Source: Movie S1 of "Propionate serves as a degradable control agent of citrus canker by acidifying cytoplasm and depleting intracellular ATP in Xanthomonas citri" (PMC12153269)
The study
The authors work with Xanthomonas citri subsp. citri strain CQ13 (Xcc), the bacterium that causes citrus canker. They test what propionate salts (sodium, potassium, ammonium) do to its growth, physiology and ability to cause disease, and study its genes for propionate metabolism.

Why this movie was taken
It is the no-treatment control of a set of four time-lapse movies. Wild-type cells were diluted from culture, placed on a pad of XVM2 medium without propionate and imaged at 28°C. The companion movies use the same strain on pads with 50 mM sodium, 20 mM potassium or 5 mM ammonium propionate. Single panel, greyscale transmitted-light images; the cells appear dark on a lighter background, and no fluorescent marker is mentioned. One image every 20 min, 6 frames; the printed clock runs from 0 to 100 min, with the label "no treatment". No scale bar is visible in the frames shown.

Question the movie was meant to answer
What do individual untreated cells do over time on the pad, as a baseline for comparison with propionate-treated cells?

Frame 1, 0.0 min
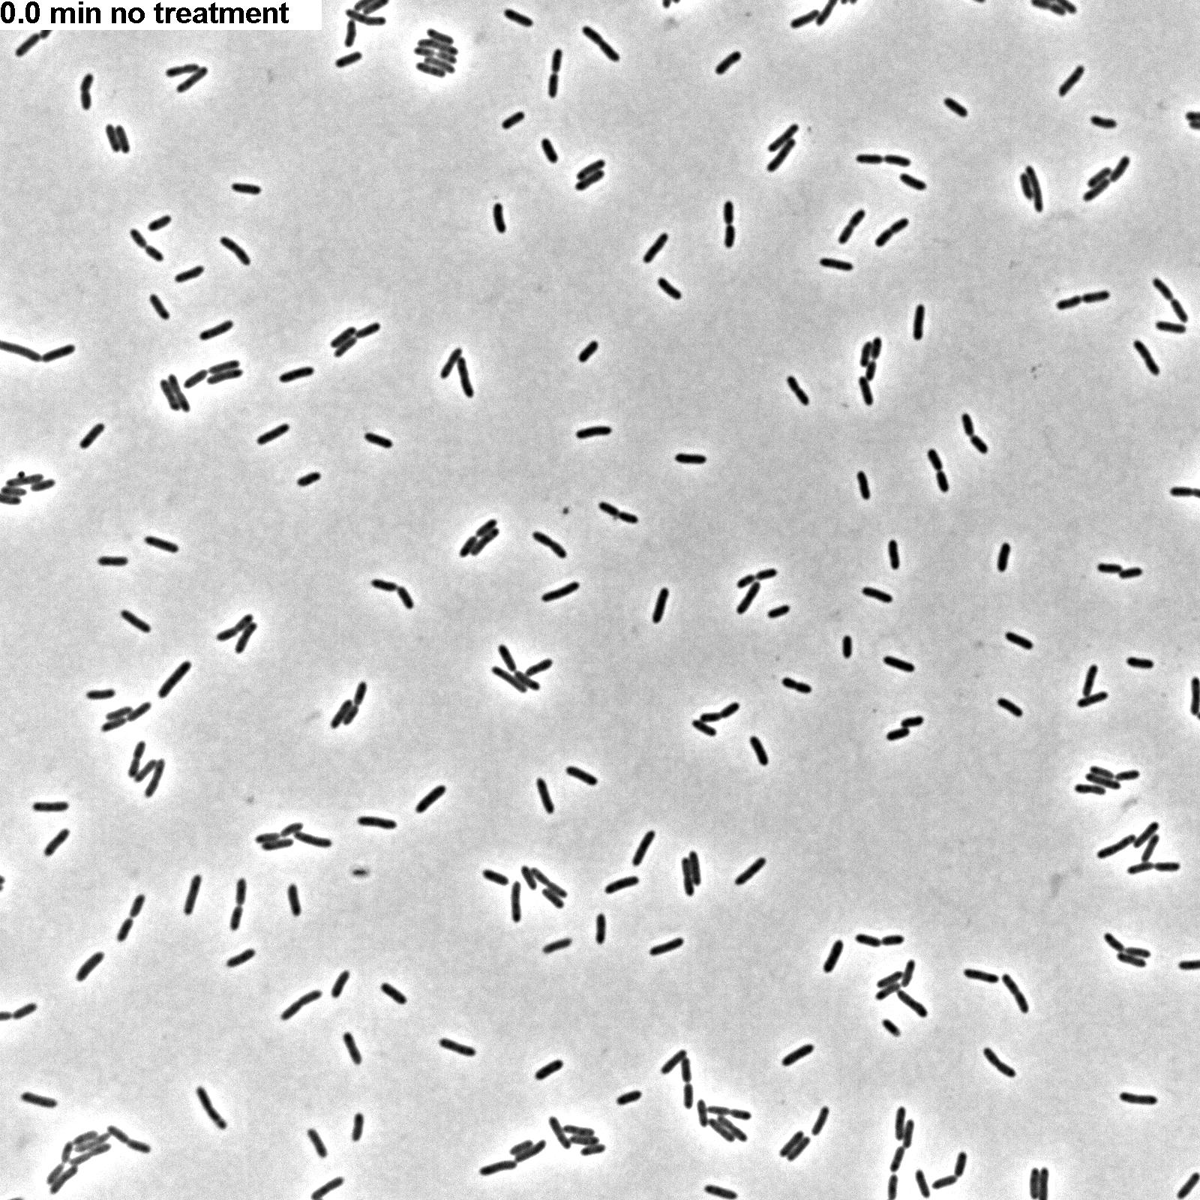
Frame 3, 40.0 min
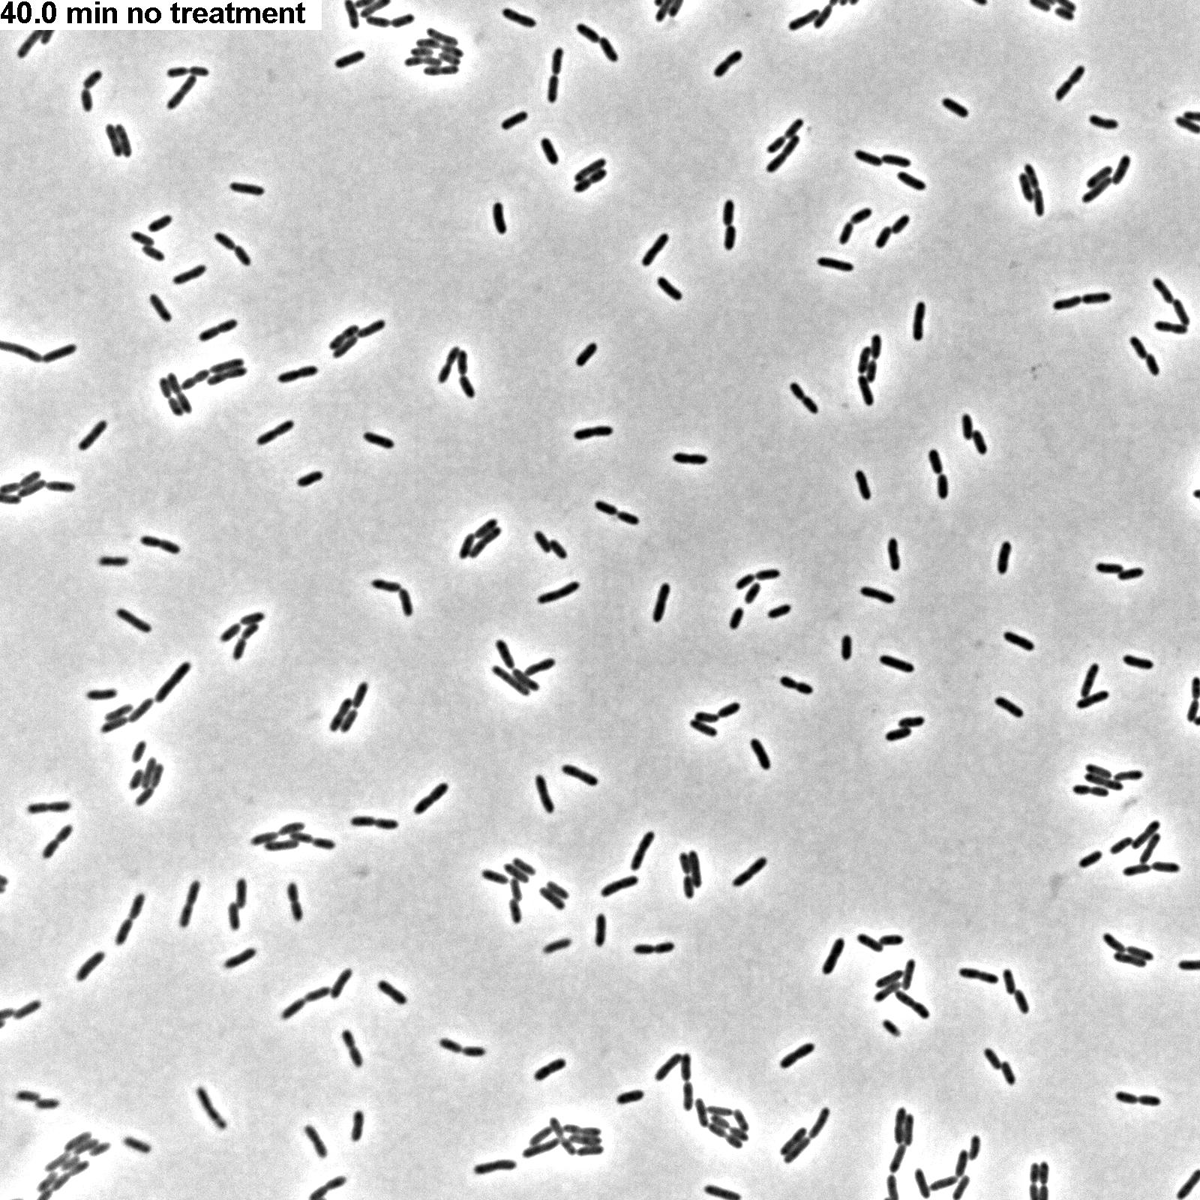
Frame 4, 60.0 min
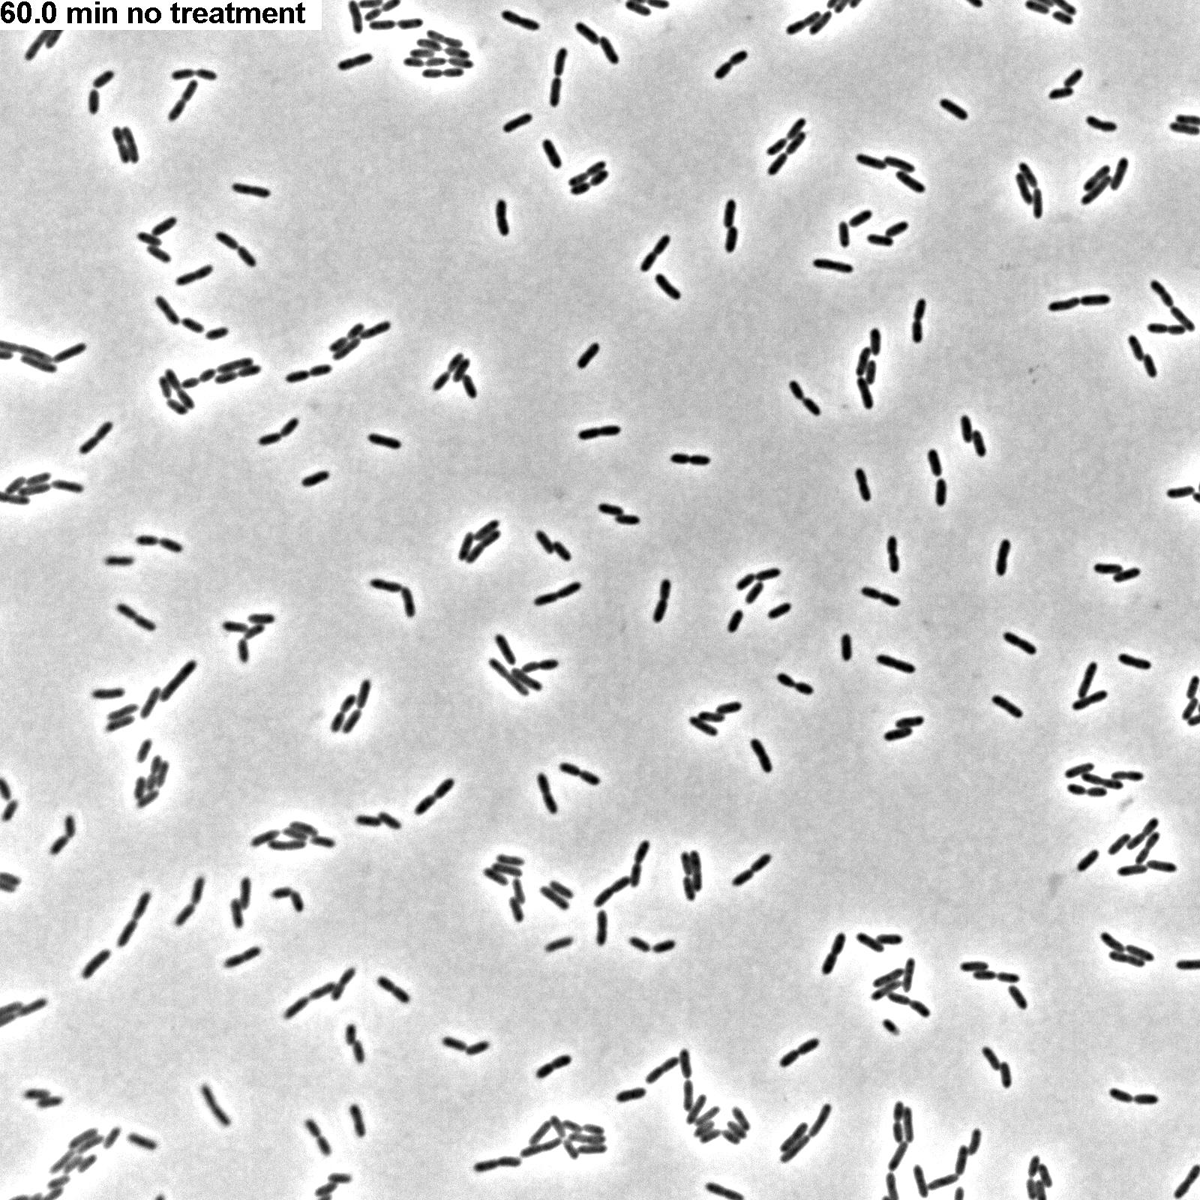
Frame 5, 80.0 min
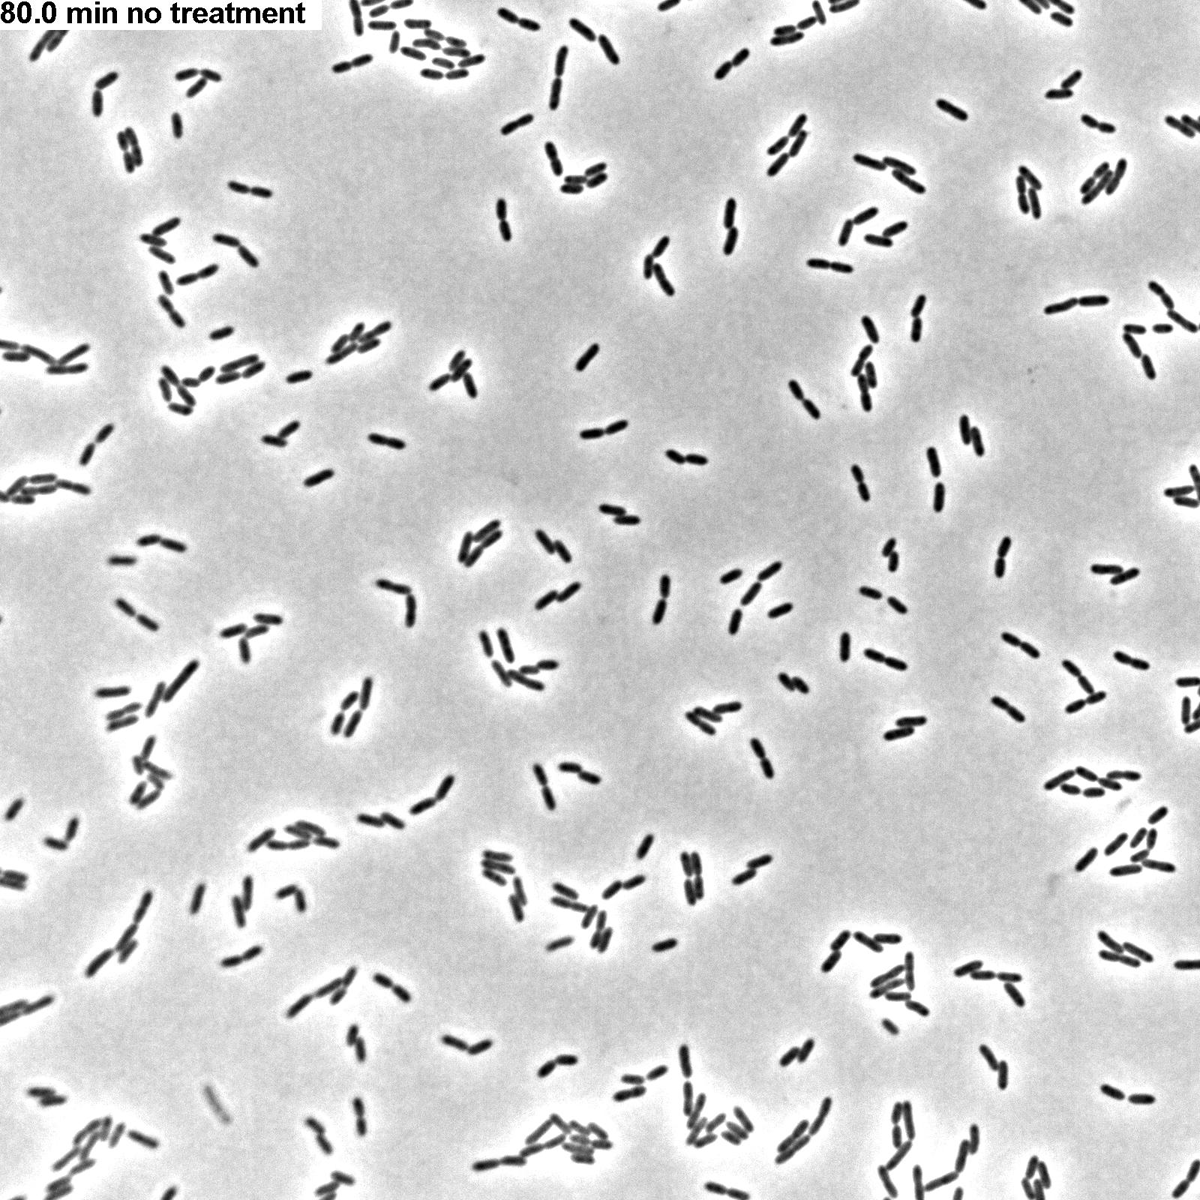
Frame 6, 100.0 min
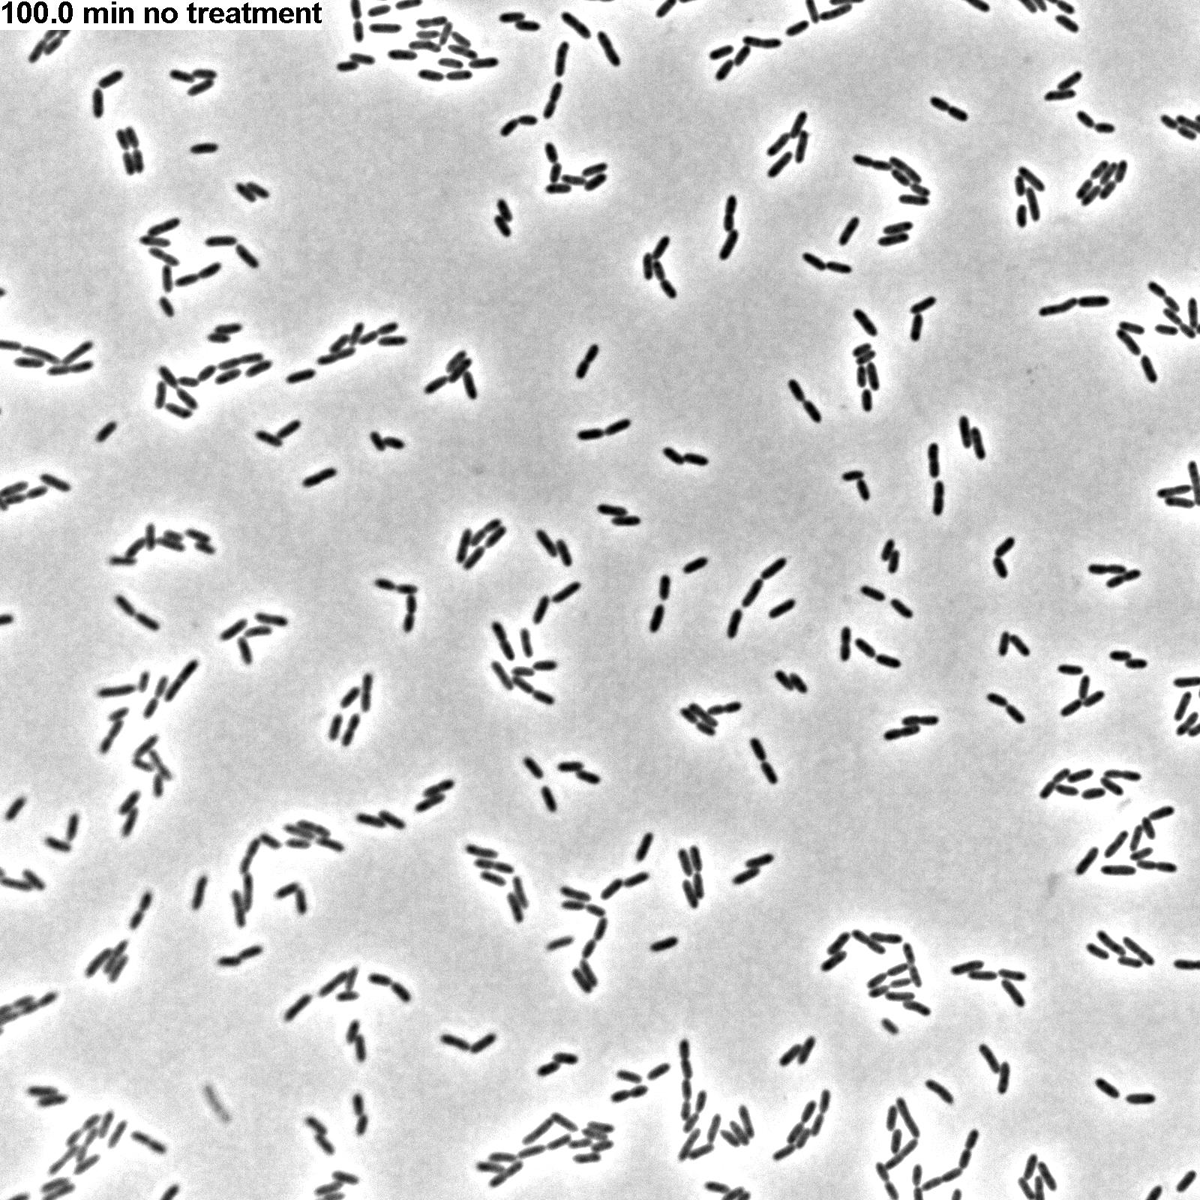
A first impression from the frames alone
Relocated cells end up against existing cells, making new groups within one interval. Seen: one short rod plus one pair at 80 min become about seven touching cells at 100 min, more than one division round can supply. At the same time, rods below the lower-left cluster form an arch connected to it, although open pad lies all around. Inference: moving cells may be captured by adhesion to other cells, by shared exopolysaccharide or pili, or by capillary attraction in the thin water film around cells. This would be early aggregation running alongside clonal growth. Without an encounter model, chance landing is not excluded.

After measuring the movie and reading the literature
Canker bacteria change clusters; capture by neighbours unproven
In the last 20 minutes of the untreated movie, one small cluster of citrus canker bacteria gains about four cells just as a cluster beside it loses a similar amount, but the handful of such moves is too few to show that bacteria capture one another.

An untreated Xanthomonas citri cell on a pad should found its own small cluster. The first reader saw one group grow faster than division allows and suggested that moving cells are captured by others. The movie cannot test capture directly: it has no kin label, mutant or path between frames.

One of the two examples is real. Three rods at 80 min are about seven at 100 min, and their area nearly doubles while the field grows 12%. Among 112 groups this is the largest gain, and the cluster beside it shows the largest loss. Together they grow 9%. The natural inference is that three or four cells crossed two to four cell lengths, so the new group is probably of mixed descent. The second example, the arch, involves no outside arrival: a resident rod pivots, divides and bridges a gap. A window on its lower part alone does gain 41%, so local shifting happened.

Do cells land beside others more than chance? The thirteen flagged cells make eight events. Per cell, 4 of 13 lie within 6 px of a resident cell where 14% is expected (p=0.10). Per event, 4 of 8 do, where about 1.5-1.7 are expected (p=0.05-0.07; median gap p=0.03-0.04). That lean is against pure chance. It depends on two events that are a cluster's own cells rearranging; without them it is 2 of 6 (p about 0.3). Two of eight events end in open pad. Whether groups coalesce depends on the gap allowed. The honest answer is that capture is undecided.

Movement is almost confined to the last interval, and none is found in 15 intervals of three propionate movies. Loss of activity is one reading, and lower pilus-regulator transcripts in Fig S4E fit it. However, only the untreated pad contracted, between 40 and 80 min, while cells paled. Drug effect and pad change cannot be separated. Passive flow alone is less likely because movement peaks after contraction and most nearby cells stay put.

Pilus-driven twitching with ordinary encounters is the best, inferred, explanation: X. citri is known to leave colonies singly or in small groups in this way. The source paper does not discuss it; Fig 1G merely shows some rearrangement. What remains new is one well-balanced transfer between two small clusters, of modest interest. Two colours, pilus mutants and one-minute imaging would decide it.

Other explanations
1. Capture by adhesion, polysaccharide or pili (first reader), about 15%. For: event-level lean to neighbours (p=0.03-0.07); the detector misses about a third of contact landings (68% found at <=3 px) and flags only 2 of the 3-4 newcomers in the main group. Against: the lean rests on two within-cluster rearrangements; 2 of 8 events land in open pad; no clear net coalescence. Not tested: any adhesin, polysaccharide or pilus.
2. Film flow, pad contraction or capillary pull, about 20%. For: contraction and paling from 40 min, only in the untreated movie. Against: relocations peak after contraction stops, and most neighbours stay put. Within 100 px of landings the share of cells keeping >=70% overlap ranges from 3/8 to 9/9, against 72% field-wide; 4/4 and 9/9 around the main group. Short local flows are not excluded.
3. Swimming or reattachment through a liquid layer, about 5%. For: unseen at 20 min sampling. Against: area balances between neighbours in the one case checked.
4. Division alone: rejected for the seven-cell group; growth plus local pivoting explains the arch.
5. Splice or stage shift: rejected.

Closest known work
Nearest: PMC8389850 (opened). Same: X. citri moving late, singly or in small groups, at the agar(ose) interface, with pilus mutants failing. Differs: KB medium, colony edge, hours; the passages read do not test where cells land. What is left as new: one documented transfer between two small clusters within 20 min on XVM2, and an inconclusive landing test.
PMC6420035 (opened): model of preferential attachment of planktonic cells to aggregates, citing biased surface movement in P. aeruginosa. Same idea of recruitment; differs in being simulation, not X. citri.
PMC6224386 (abstract only): pilus forces in Neisseria microcolonies.
PMC5856753 (abstract only): polar adhesion and daughter rearrangement in E. coli and P. aeruginosa, relevant to pivoting rods.

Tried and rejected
A 12 px search radius gave a strong excess near neighbours (48% of 29 within 3 px against 9-13%); not used as evidence of capture because it includes pivoting sisters and daughters. At 20 px, per-cell nulls were not significant; a per-event null was borderline. Departures as counter-evidence were dropped after measuring the base rate. Detector check: it finds moves visible by eye and 68-100% of synthetic landings, with no interior whole-cell false positives in treated movies, but treated cells barely grow, so they do not test false positives from growth and pivoting.

